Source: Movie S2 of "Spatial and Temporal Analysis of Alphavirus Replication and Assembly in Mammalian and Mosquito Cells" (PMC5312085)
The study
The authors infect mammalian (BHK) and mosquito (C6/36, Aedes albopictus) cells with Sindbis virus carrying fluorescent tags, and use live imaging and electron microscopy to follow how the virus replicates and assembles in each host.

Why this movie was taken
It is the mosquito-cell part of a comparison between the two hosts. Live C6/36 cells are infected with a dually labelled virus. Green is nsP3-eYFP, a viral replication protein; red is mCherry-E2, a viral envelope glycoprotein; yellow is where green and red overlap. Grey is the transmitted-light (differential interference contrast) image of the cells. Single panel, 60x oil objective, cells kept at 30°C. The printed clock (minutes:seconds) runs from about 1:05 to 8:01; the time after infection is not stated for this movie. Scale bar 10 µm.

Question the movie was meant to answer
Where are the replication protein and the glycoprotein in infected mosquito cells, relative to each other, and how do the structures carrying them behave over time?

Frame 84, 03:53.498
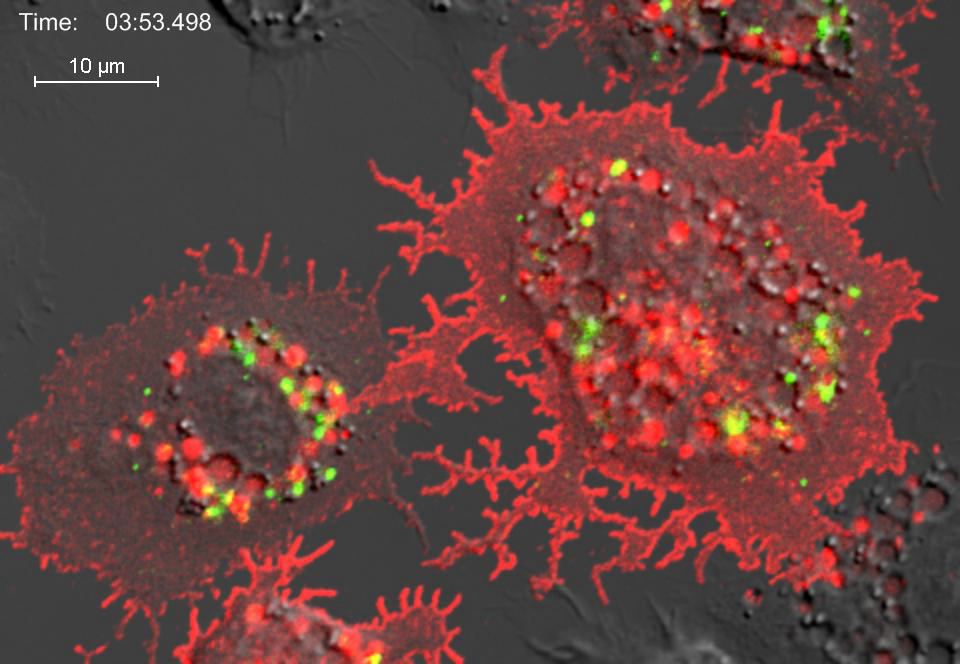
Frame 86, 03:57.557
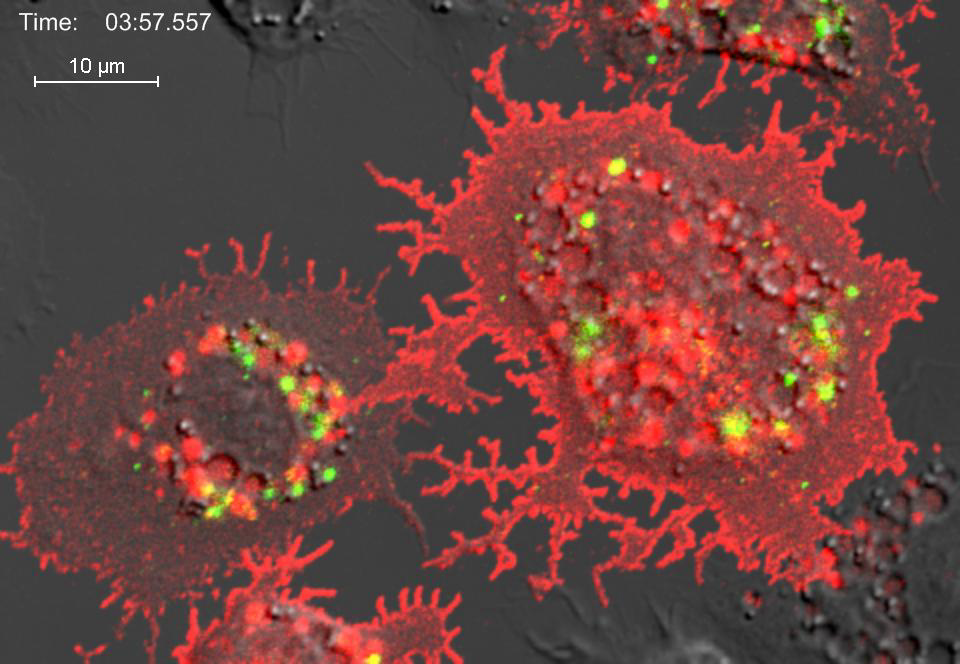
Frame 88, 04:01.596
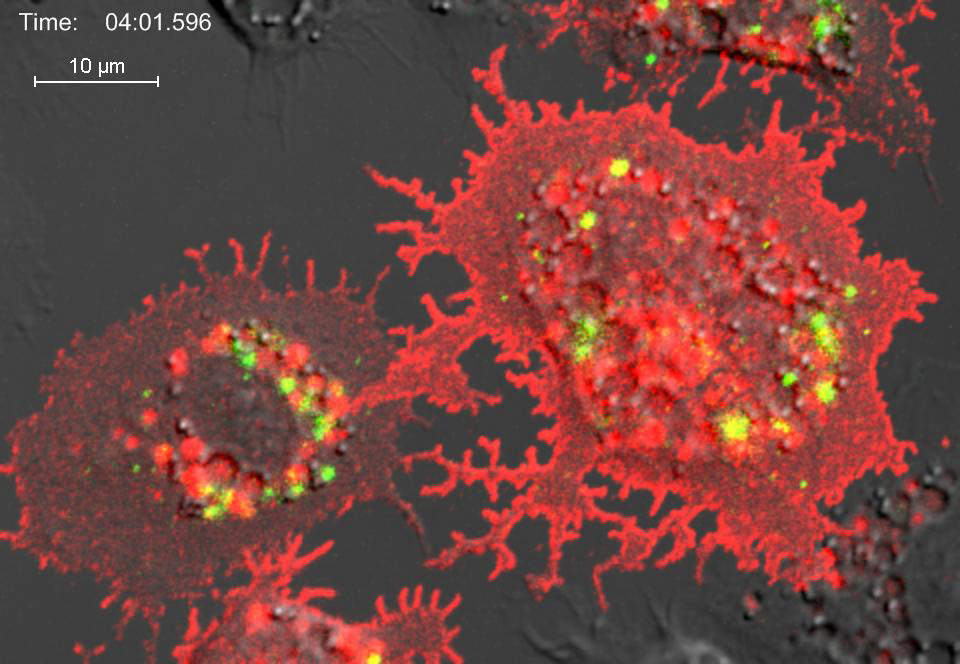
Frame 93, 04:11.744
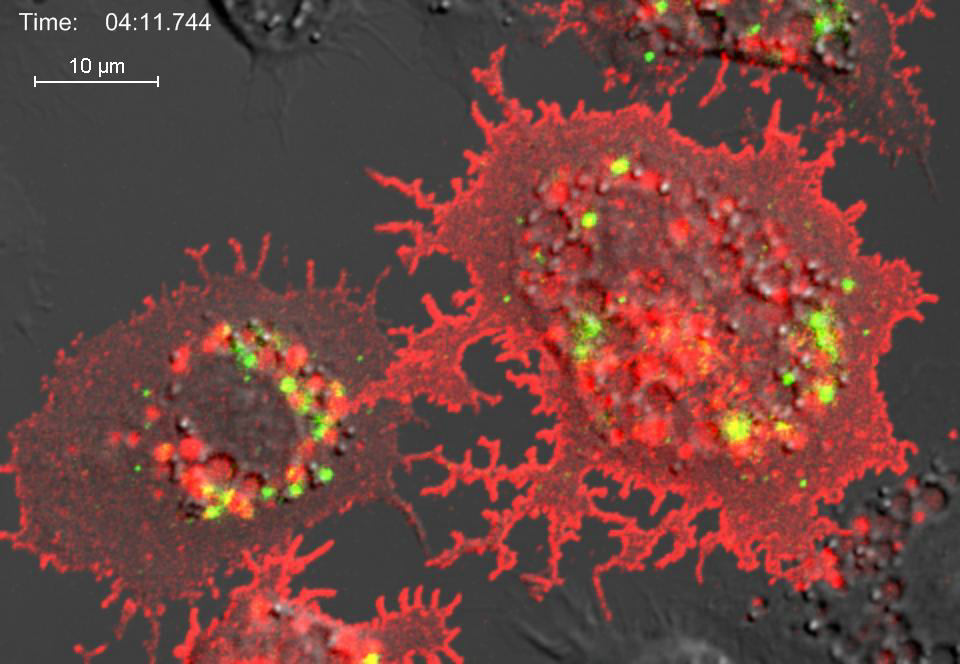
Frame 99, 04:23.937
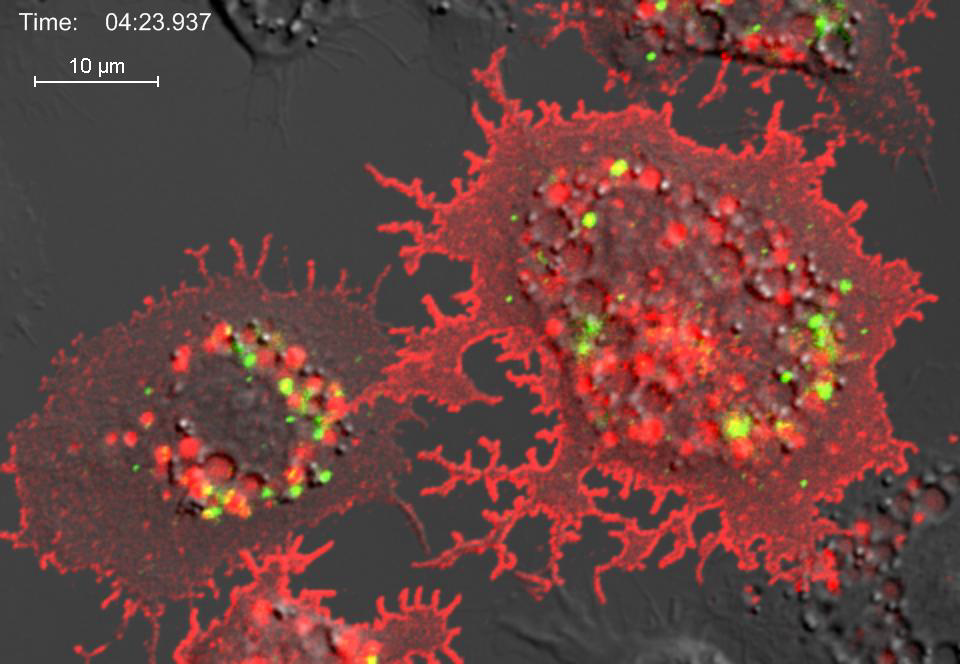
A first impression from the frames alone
NsP3 may form two kinds of assembly: compact, E2-poor foci and granular, E2-mixed clusters. In near-attached-side views the nsP3 group on the right flank, the group on the opposite flank and the large lower cluster break into fuzzy granules with E2 mixed in. A small nsP3 focus only about 2-3 µm from the right-flank group stays smooth, compact and almost free of E2 in the same frames. My earlier notes put the compact/granular difference down to depth, but such close neighbours in the same frames make depth a weaker explanation, though not an excluded one. Guess: the compact foci are nsP3-Rasputin-type protein granules and the granular ones are membrane-associated replication clusters. If so, counting all nsP3 foci as replication sites would mislead any co-localisation with E2.

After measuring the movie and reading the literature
Grainy versus smooth viral spots is mostly focus
In one infected mosquito cell some replication-protein spots look smooth and others grainy, but the grainy clusters are sharp lobes or shells when the microscope is focused deeper, so this movie does not show two kinds of viral assembly.

The tests that would settle this, z-stacks with dsRNA and Rasputin markers on the same foci, cannot be run on this movie. One test also went against a simple focus explanation: in the main cell, 3 of 7 nsP3 foci, including the one in question, kept their fine texture when the plane moved, while the large groups lost it.

The virus copies its genome on membranes with nsP3 in the machinery; nsP3 can also gather in protein granules with the host protein Rasputin. The first reader saw a smooth, nearly E2-free nsP3 spot near grainy, E2-mixed groups and guessed that these were the two things.

The spot is real. It has the least E2 of seven foci measured in that cell: 0.02 of its nsP3 signal deep and 0.16 near the surface, against 0.44 and 0.67 for the lower cluster.

The operator refocused during the movie, and that changes the groups. In frames 16-26 the lower cluster is a hollow shell and the right-flank group is smooth lobes beside E2 vacuoles. Matching 20 foci between that plane and frames 120-150, edges soften in 18 of 20 and E2/nsP3 rises in 19 of 20, the compact focus included. A shell around an E2-filled vacuole, seen under an E2-coated surface, will look mixed.

The two traits are not convincingly linked. One smooth focus over the upper nucleus carries as much E2 as the lower cluster, and the left group is E2-poor in the deep plane. Across 20 foci, E2 against texture (rho -0.30) or edge (-0.37) leans the predicted way but is not significant; among 12 similar-sized foci it is weaker still. Sharpness mostly follows size.

The grain is not simply detector noise: frame differences in clusters are correlated over several pixels, so movement, focus change or real fine structure contributes. Which of these is untested.

The source paper describes nsP3 around E2 vacuoles, and Fig S2 shows spots and rings in the same kind of cell. In Fig 4D round nsP3 foci contain nsP4 and one irregular patch has less, opposite to the guess, though in fixed cells with another tag. Electron micrographs carry no nsP3 label. The nearest opened paper places nsP3 granules beside dsRNA foci in human cells with chikungunya; a Sindbis paper on different nsP3 complexes could not be opened.

Verdict: the granular, E2-mixed class is mainly a matter of focus and size, about 70% likely. What remains is one E2-poor focus in one cell, of unknown identity. That not every nsP3 spot is a replication site is a fair, already known caution.

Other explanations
(a) Two molecular kinds, Rasputin-type granules and membrane replication clusters (about 10%). For: 3 of 7 main-cell foci keep their texture; one is near E2-free at both depths; E2 correlations have the predicted sign. Against: those correlations are not significant in 20 or in 12 similar-sized foci; 1 of the 3 smooth foci carries as much E2 as the lower cluster. In Fig 4D many round nsP3 foci contain nsP4 while one irregular patch is relatively nsP4-poor, opposite to the guess; in Fig 4C nsP3 foci occur with and without dsRNA. Both are fixed cells with another tag and judged by eye.

(b) Real mobile small vesicles or sub-structure inside large clusters, alone or with focus (about 20%). For: slow decay of texture correlation and broad frame-difference correlation. Against: in the deep plane the clusters are not granular.

(c) E2 co-packaged in the clusters. For: lower cluster exceeds the compact focus in both planes. Against: in the deep plane it is a shell around a vacuole, so vertical overlap suffices.

(d) Display saturation makes the small focus smooth: 17-21% of its pixels, but 17-34% in other foci deep, so not the sole cause.

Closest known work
Nearest opened: PMC6069192 (passages). Same: nsP3 granules distinguished from nearby dsRNA foci. Differs: chikungunya replicon, human cells, G3BP and dsRNA markers, no E2. 
PMC4573678 (opened, passages): nsP3 granules capture Rasputin in mosquito cells; nsP3 expressed alone, no replication clusters.
PMC7905232 (opened, passages): nsP3 of several alphaviruses forms granules with Rasputin in C6/36; transfection, no replication.
PMC5312085 (source): spots and shells around E2 vacuoles.
Gorchakov 2008, 'Different types of nsP3-containing protein complexes in Sindbis virus-infected cells' (PMC2566286), closest by title, not available. Frolova 2006 (PMC1440443), not available.
Left as new: only a single E2-poor nsP3 focus in one cell, without identity.

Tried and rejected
Pure detector noise as the cause of the grain: my first reading, withdrawn because cluster frame differences are correlated over several pixels, more than the membrane control, and noise at equal brightness rose. Equal defocus for all foci: not supported, since 3 of 7 main-cell foci kept their texture. E2-texture coupling in 8 main-cell foci, r = -0.54 for E2 against edge, became rho = -0.37 and -0.30, not significant, in 20. Two-population fits: mixed. Granularity amplitude is dominated by a focus's own edge. Uncorrected red/green ratio exaggerates E2; the 0.28 correction is estimated from the greenest pixels, and a few of the greenest pixels fall lower. 7 of 27 deep foci had no match in the near plane. The simulation's blur widths and photon count were assumed.

